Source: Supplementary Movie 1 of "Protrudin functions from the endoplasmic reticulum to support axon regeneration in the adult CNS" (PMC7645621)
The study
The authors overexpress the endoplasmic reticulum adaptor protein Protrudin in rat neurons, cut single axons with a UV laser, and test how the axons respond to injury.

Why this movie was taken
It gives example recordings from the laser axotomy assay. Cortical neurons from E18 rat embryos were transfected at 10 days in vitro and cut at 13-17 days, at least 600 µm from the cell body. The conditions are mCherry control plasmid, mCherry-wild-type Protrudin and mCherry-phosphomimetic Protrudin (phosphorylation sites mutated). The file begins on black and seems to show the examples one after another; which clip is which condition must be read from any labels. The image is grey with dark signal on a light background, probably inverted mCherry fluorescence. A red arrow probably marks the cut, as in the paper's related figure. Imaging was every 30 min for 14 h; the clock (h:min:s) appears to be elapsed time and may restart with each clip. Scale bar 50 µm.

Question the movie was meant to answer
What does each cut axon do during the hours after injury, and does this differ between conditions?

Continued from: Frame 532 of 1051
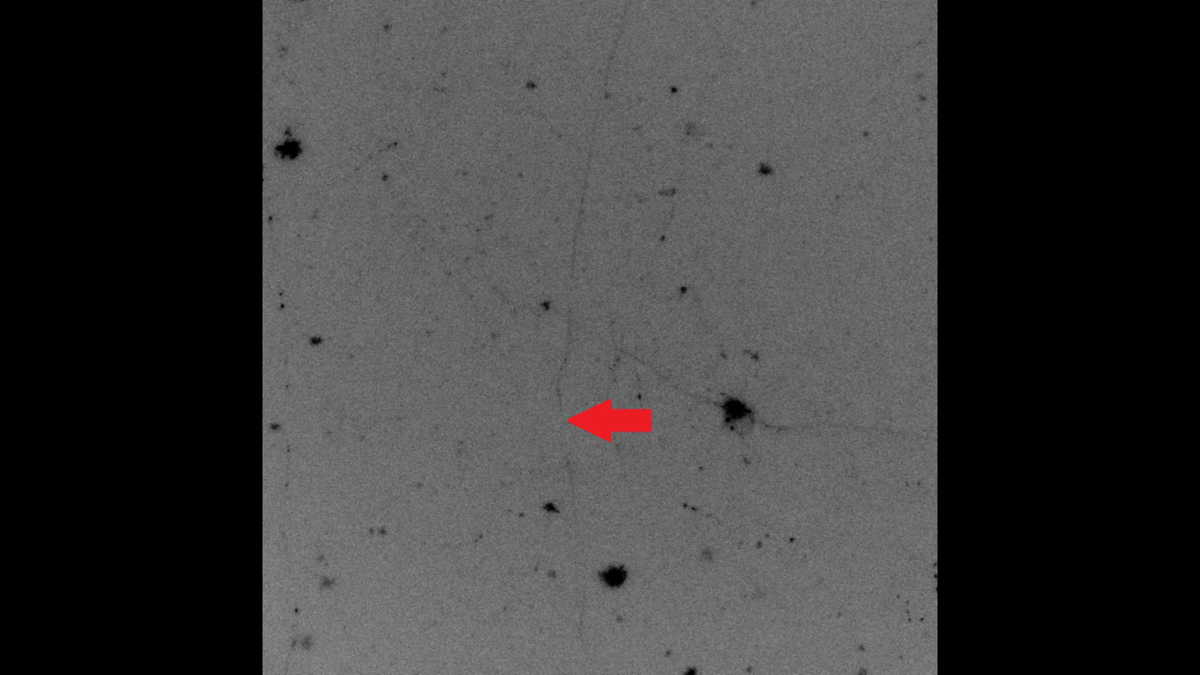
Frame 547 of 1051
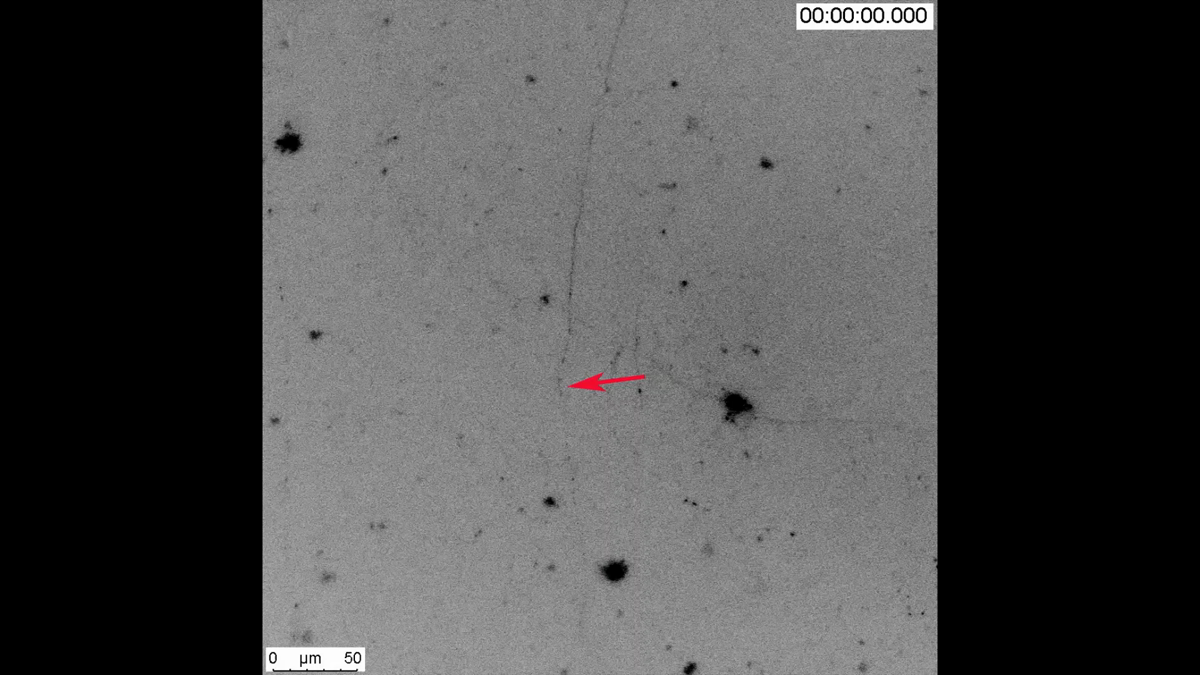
The injured axon is now at the start of its timed recording (clock zero), and its two stumps already look different. One carries a stronger, continuous signal through most of its length, but its last 35-40 µm, next to the cut, is reduced to faint, interrupted spots. It still ends close to where it did just after the cut, so the tip has barely retracted. Calcium entering at the cut probably breaks up microtubules and fragments ER locally. If the label is on Protrudin, the spots could be broken ER or endosomes, although in so faint an axon they could also be an intact thin segment near the detection limit.

Across the gap, the other stump has weakened to a few scattered dots. The arrow now marks the better-preserved end, so that one is probably proximal and the fading one distal.

Contrast or focus has also changed, since a small neurite nearby looks darker too, so the stronger shaft need not mean Protrudin has arrived. There is no bulb or growth cone yet.

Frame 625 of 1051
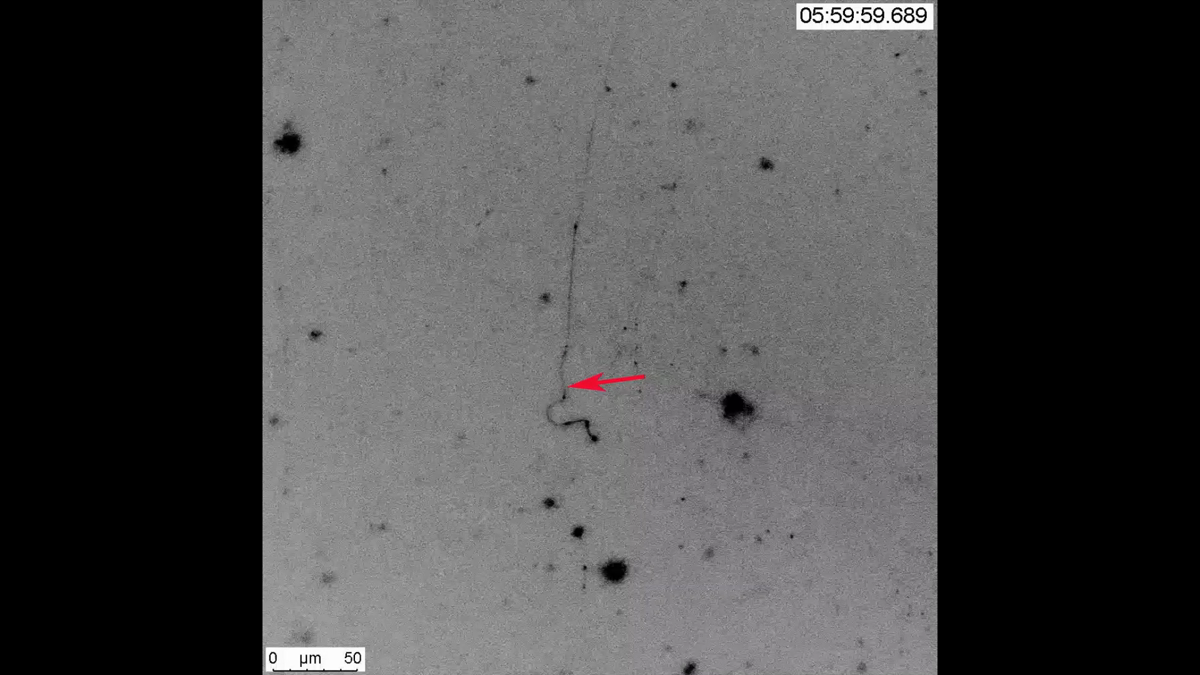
The wild-type Protrudin axon is regenerating: its proximal stump pauses for about 2 h, then adds roughly 60 µm of new path by 6 h. The sparse last stretch becomes continuous and ends in a dense swelling by 1 h, so it was probably emptied rather than irreversibly broken. In similar cultures, label leaves the cut end and then flows back as the tip seals (PMC5779230). The swelling lengthens by 2 h, then advances at about 16 µm/h on average. Here the bulb precedes growth, unlike the first axon's stalled bulb.

The tip turns sharply as it grows, leaving a looped shaft, so it ends only about 40 µm in a straight line from where it paused. It is as though it were seeking adhesion without a straight path. Label stays densest in the advancing end, which fits delivery of ER, endosomes and membrane along rebuilt microtubules, though neither is resolved. No spread growth cone is visible, but thin actin-rich edges could escape this label.

This confirms the proximal side. Across the cut, the distal piece withdraws well away from the gap and gathers a dense bead. A strand beyond that bead, clear at 2.5 h, is reduced to isolated dots by about 4.5 h, consistent with degeneration. Beading in uncut neighbours also warns of fading or focus changes. One axon cannot show that Protrudin caused the regrowth.

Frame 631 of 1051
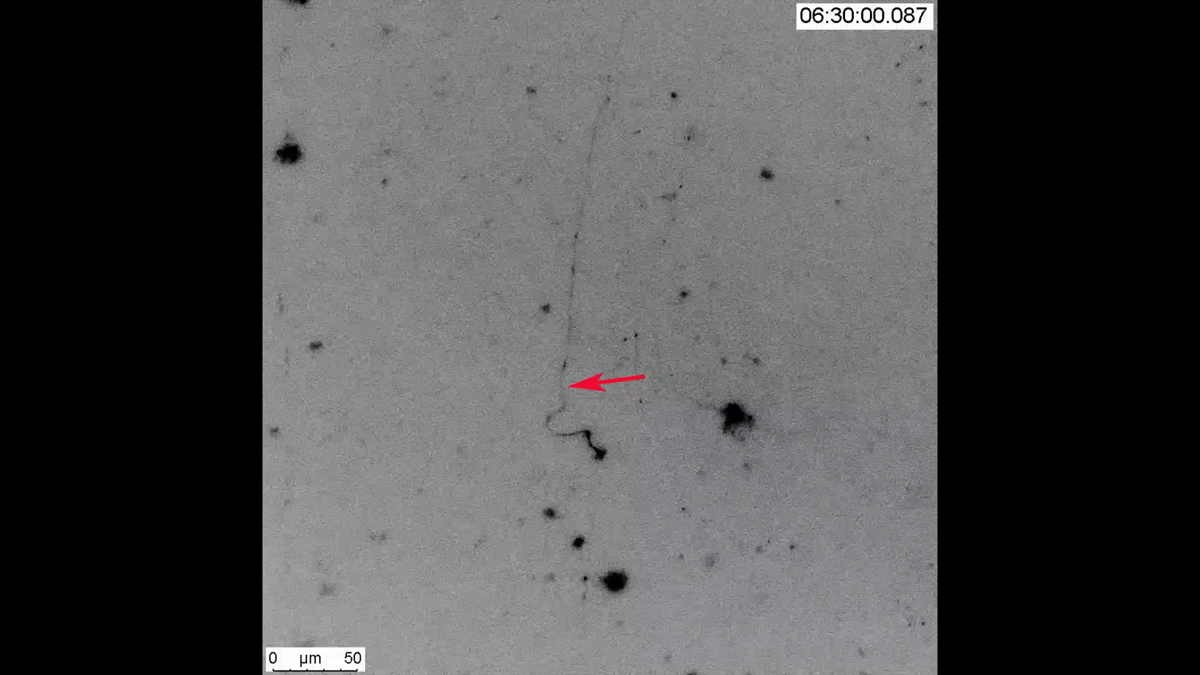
The wild-type Protrudin axon is still regenerating, but its tip advances more slowly than its earlier average. Between 6 and 6.5 h the whole field drifts by about 6 µm. Measured against fixed debris, the tip gains only about 4-5 µm, roughly 9 µm/h. The loop and last bend keep their positions, so the new length is added at the tip beyond an apparently anchored shaft, rather than by pulling the shaft forward.

The end changes from a compact bulb to a broader, slightly angular swelling, and the neck behind it thickens. Membrane and ER are possibly arriving faster than they are used for extension, perhaps as the tip spreads into a small growth cone, although no filopodia are resolved.

The older shaft, a bead near the arrow and an uninjured neighbouring neurite all dim together in this one interval. That points to a focus change more than to cargo leaving the shaft, and defocus could also make the end look broader than it is.

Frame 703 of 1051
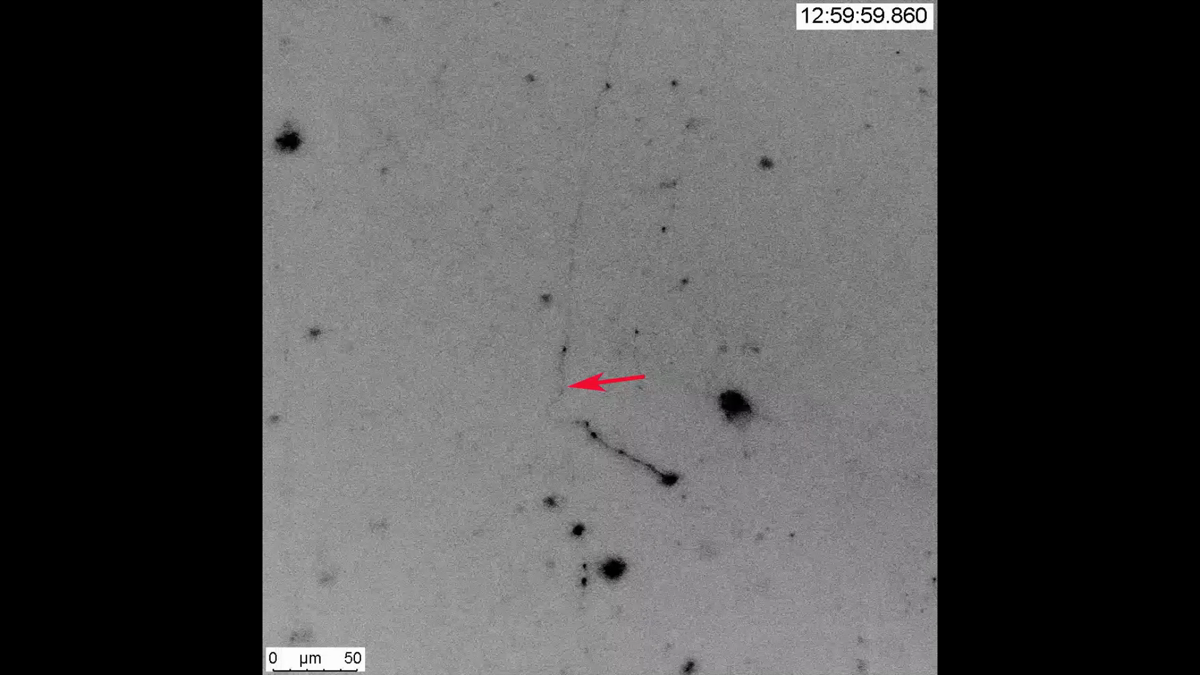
The wild-type Protrudin axon keeps regenerating until 13 h, but progressively more slowly. Relative to fixed debris its tip gains nearly 50 µm, at about 10-14 µm/h until 8.5 h and only about 3-5 µm/h after 10 h. The sharp bend behind it stays put, so the growth comes from extension beyond an anchored shaft. The new segment runs nearly straight, probably because it has found steadier adhesion.

The broad, angular end did not develop into a visible growth cone, weakening that earlier suggestion: it is compact again by 7.5 h and advances as a dense bulb. Dense patches along the new shaft change position and shape, consistent with membrane or ER cargo redistributing as the axon lengthens, though none can be tracked.

The older shaft and loop fade but remain intermittently traceable, so disconnection is unlikely. Bleaching, focus or cargo moving forward could explain the fading. The slowing may mean that supply or microtubule assembly is becoming limiting. Only scattered beads remain of the distal path.

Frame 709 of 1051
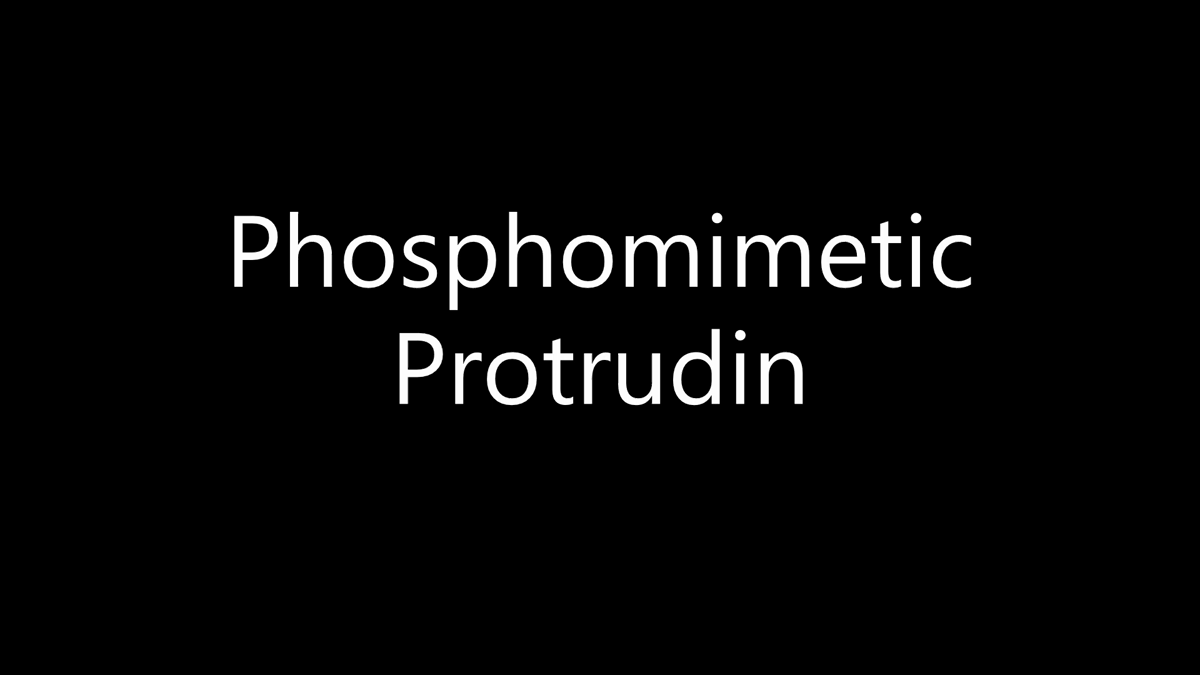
The next neuron should be one overexpressing phosphomimetic Protrudin, because the wild-type recording has given way to a card naming that form. The wild-type axon was last seen at 13 h with its proximal end still attached to a bulb-tipped new segment, roughly 80 µm in a straight line from the arrow. Its slowing therefore had not turned into visible dieback.

The mutant tests whether phosphorylation state, and not just the amount of Protrudin, limits regrowth. In other work, growth-factor signalling through ERK phosphorylates Protrudin and strengthens its binding to Rab11, favouring outward membrane traffic. If mature neurons keep Protrudin poorly phosphorylated, a form locked in the active-like state could shorten the pause before growth, sustain extension longer or support a true growth cone.

No axon is visible yet, so none of this is shown. Differences between single axons could also reflect expression level or the injury itself.

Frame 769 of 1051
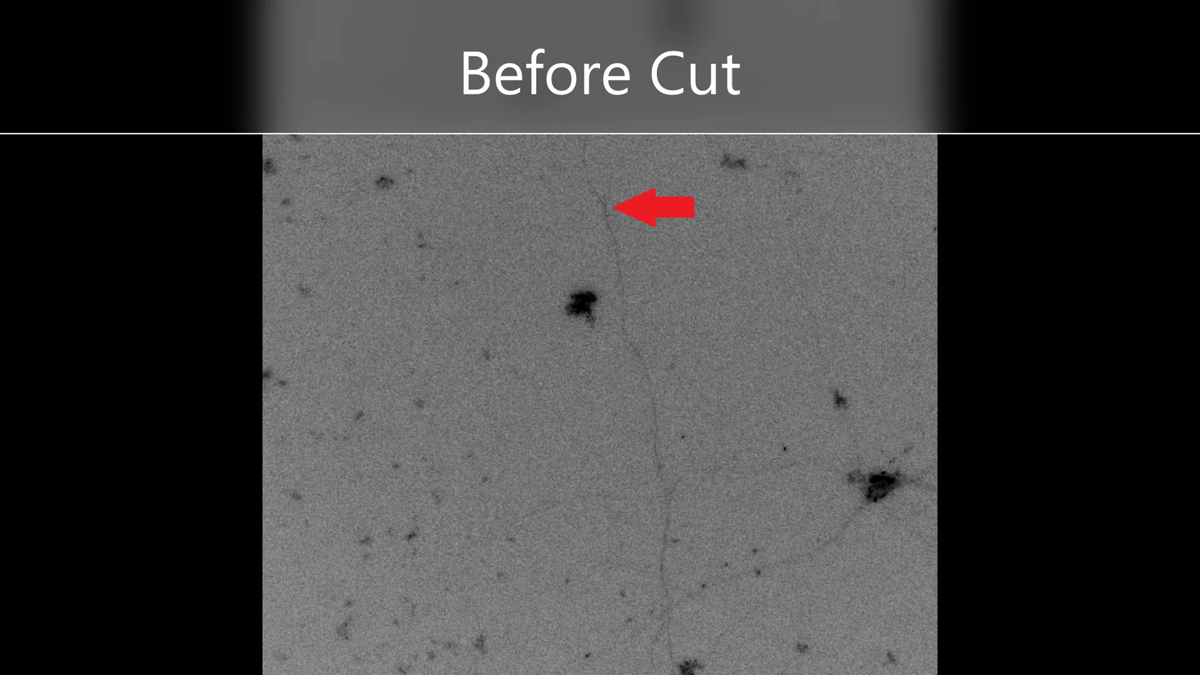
The third axon, from a neuron overexpressing phosphomimetic Protrudin according to the preceding card, is still uninjured. Under the "Before Cut" caption, it can be followed as one long, thin process through the arrow, without an obvious bulb or break.

The side with the long visible shaft is slightly more distinct and the side beyond the arrow fainter, so the former may be proximal, but no soma or clear taper settles this. Fine neurites meet or cross the shaft far from the arrow; whether they are its branches cannot be resolved. Two lead toward a dark clump, which could be a cell body or debris lying on neurites. It is unlikely to be this axon's own soma if the cut is at least 600 µm away.

Both Protrudin axons are fainter than the mCherry control, which fits mCherry fused to a membrane protein, although expression or display could differ. This held image is only a baseline and shows no effect of the mutant.

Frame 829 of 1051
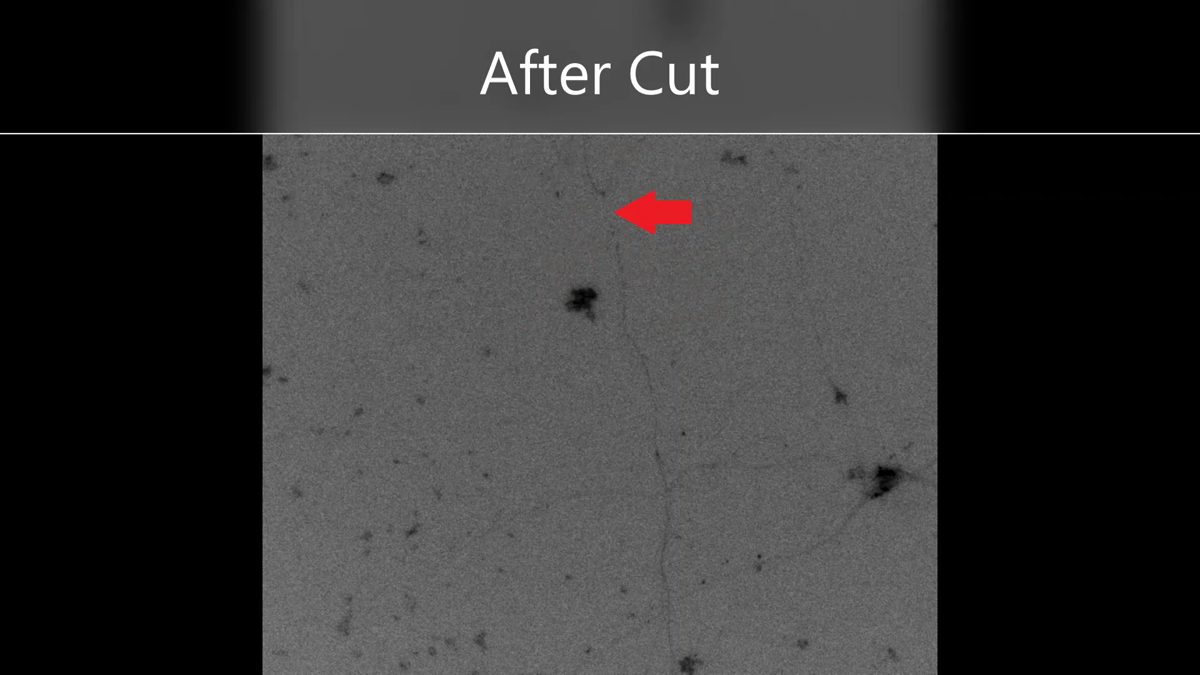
The phosphomimetic Protrudin axon is now severed. Its signal ran through the arrow before the cut, but under the "After Cut" caption it stops on both sides of a short gap holding little more than a faint speck. The short stump beyond the gap ends in a small dense bead, while the long shaft begins again as a thin, faint tip. Membrane and ER may be collapsing at the cut ends as calcium enters and the cytoskeleton breaks down, though bleaching could widen the gap.

The long shaft stays continuous, so damage is local. A bead on it far from the cut is more distinct, but uncut neurites also look clearer, so focus or contrast may explain this. One fine neurite now seems to continue on both sides of the shaft, favouring a crossing over a branch.

Neither stump shows a growth cone or regrowth. Which is proximal remains unsettled, and this early image cannot yet test the mutant.

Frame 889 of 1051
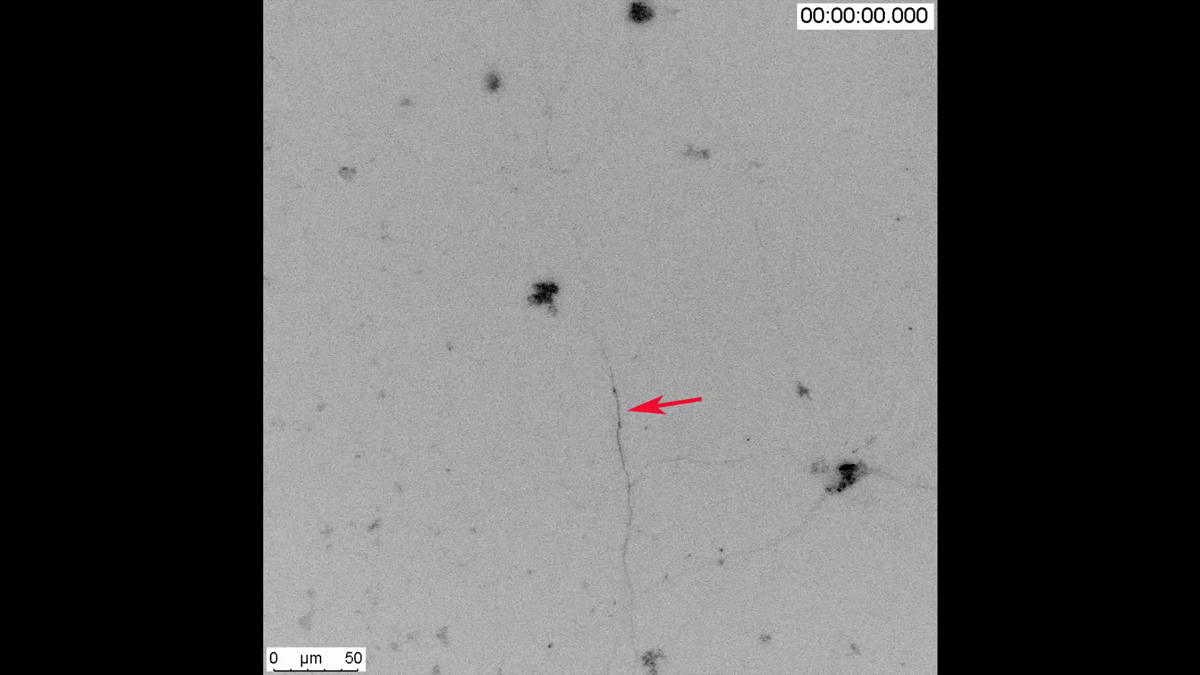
The phosphomimetic Protrudin axon has apparently died back, or at least thinned severely, before its timed recording begins at clock zero. Relative to fixed debris, the long shaft ended close to the cut just after injury. Now its last roughly 60 µm is largely lost, followed by a faint taper, and dense signal begins about 85-90 µm behind the earlier tip. Calcium-driven microtubule breakdown probably caused this, and the delay before clock zero is unknown, so it gives no rate.

The remaining end is darker and beaded, which fits retracted membrane and ER collecting there or arriving from the soma. That and the arrow's new place on this segment suggest that the long shaft is proximal. The isolated piece beyond the gap remains faintly traceable.

A fine uninjured neurite has also faded, so part of the lost tip may be an intact thread below detection. No growth cone or regrowth is visible. This initial loss exceeds that of the wild-type Protrudin axon, but one injury cannot tie it to the mutant.

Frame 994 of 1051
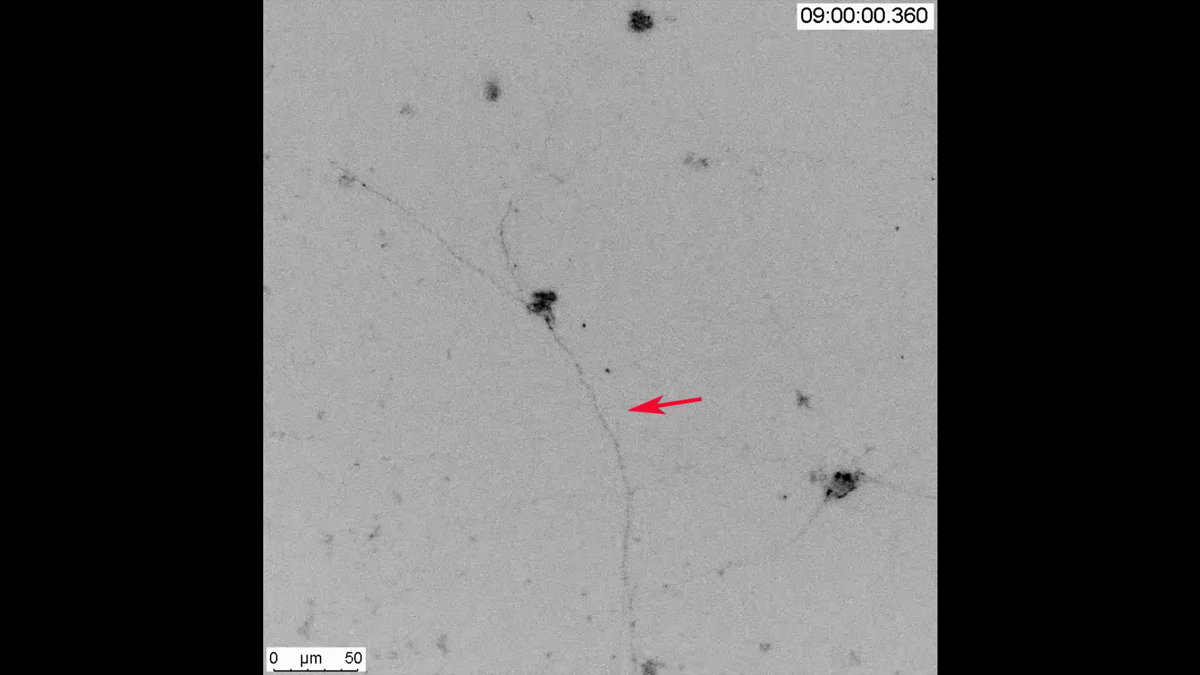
The phosphomimetic Protrudin axon is regenerating strongly, which confirms that the long shaft is proximal. It first dies back further and gathers membrane into a dense bulb by 1.5 h, roughly 130 µm behind the centre of the cut. By 3 h a thin process with its own dense tip has left the bulb. Its growth accelerates, from about 13 µm/h at first to 35 µm/h or more as it reaches a dark clump by 5.5 h. A short projection shows on the far side at 6 h, and by 6.5 h two branches have emerged. The longer advances at about 45-50 µm/h, the other more slowly, and the main path is nearly 250 µm long by 9 h, whereas the wild-type axon was already slowing.

The bulb shrinks to almost nothing by 5.5-6 h as the axon lengthens, so its stored ER and membrane were probably spent on growth. The later fading of the shaft fits dilution, or bleaching. Growth-cone splitting at the clump could explain the fork, though no cone is resolved.

The new axon leaves its old track, where only isolated beads remain; in similar cultures new axons usually leave the bulb on a different track (PMC5779230). Early dieback therefore did not predict failure here, although in those cultures long retraction generally goes with poorer regrowth. A single axon cannot prove the mutant caused this growth.

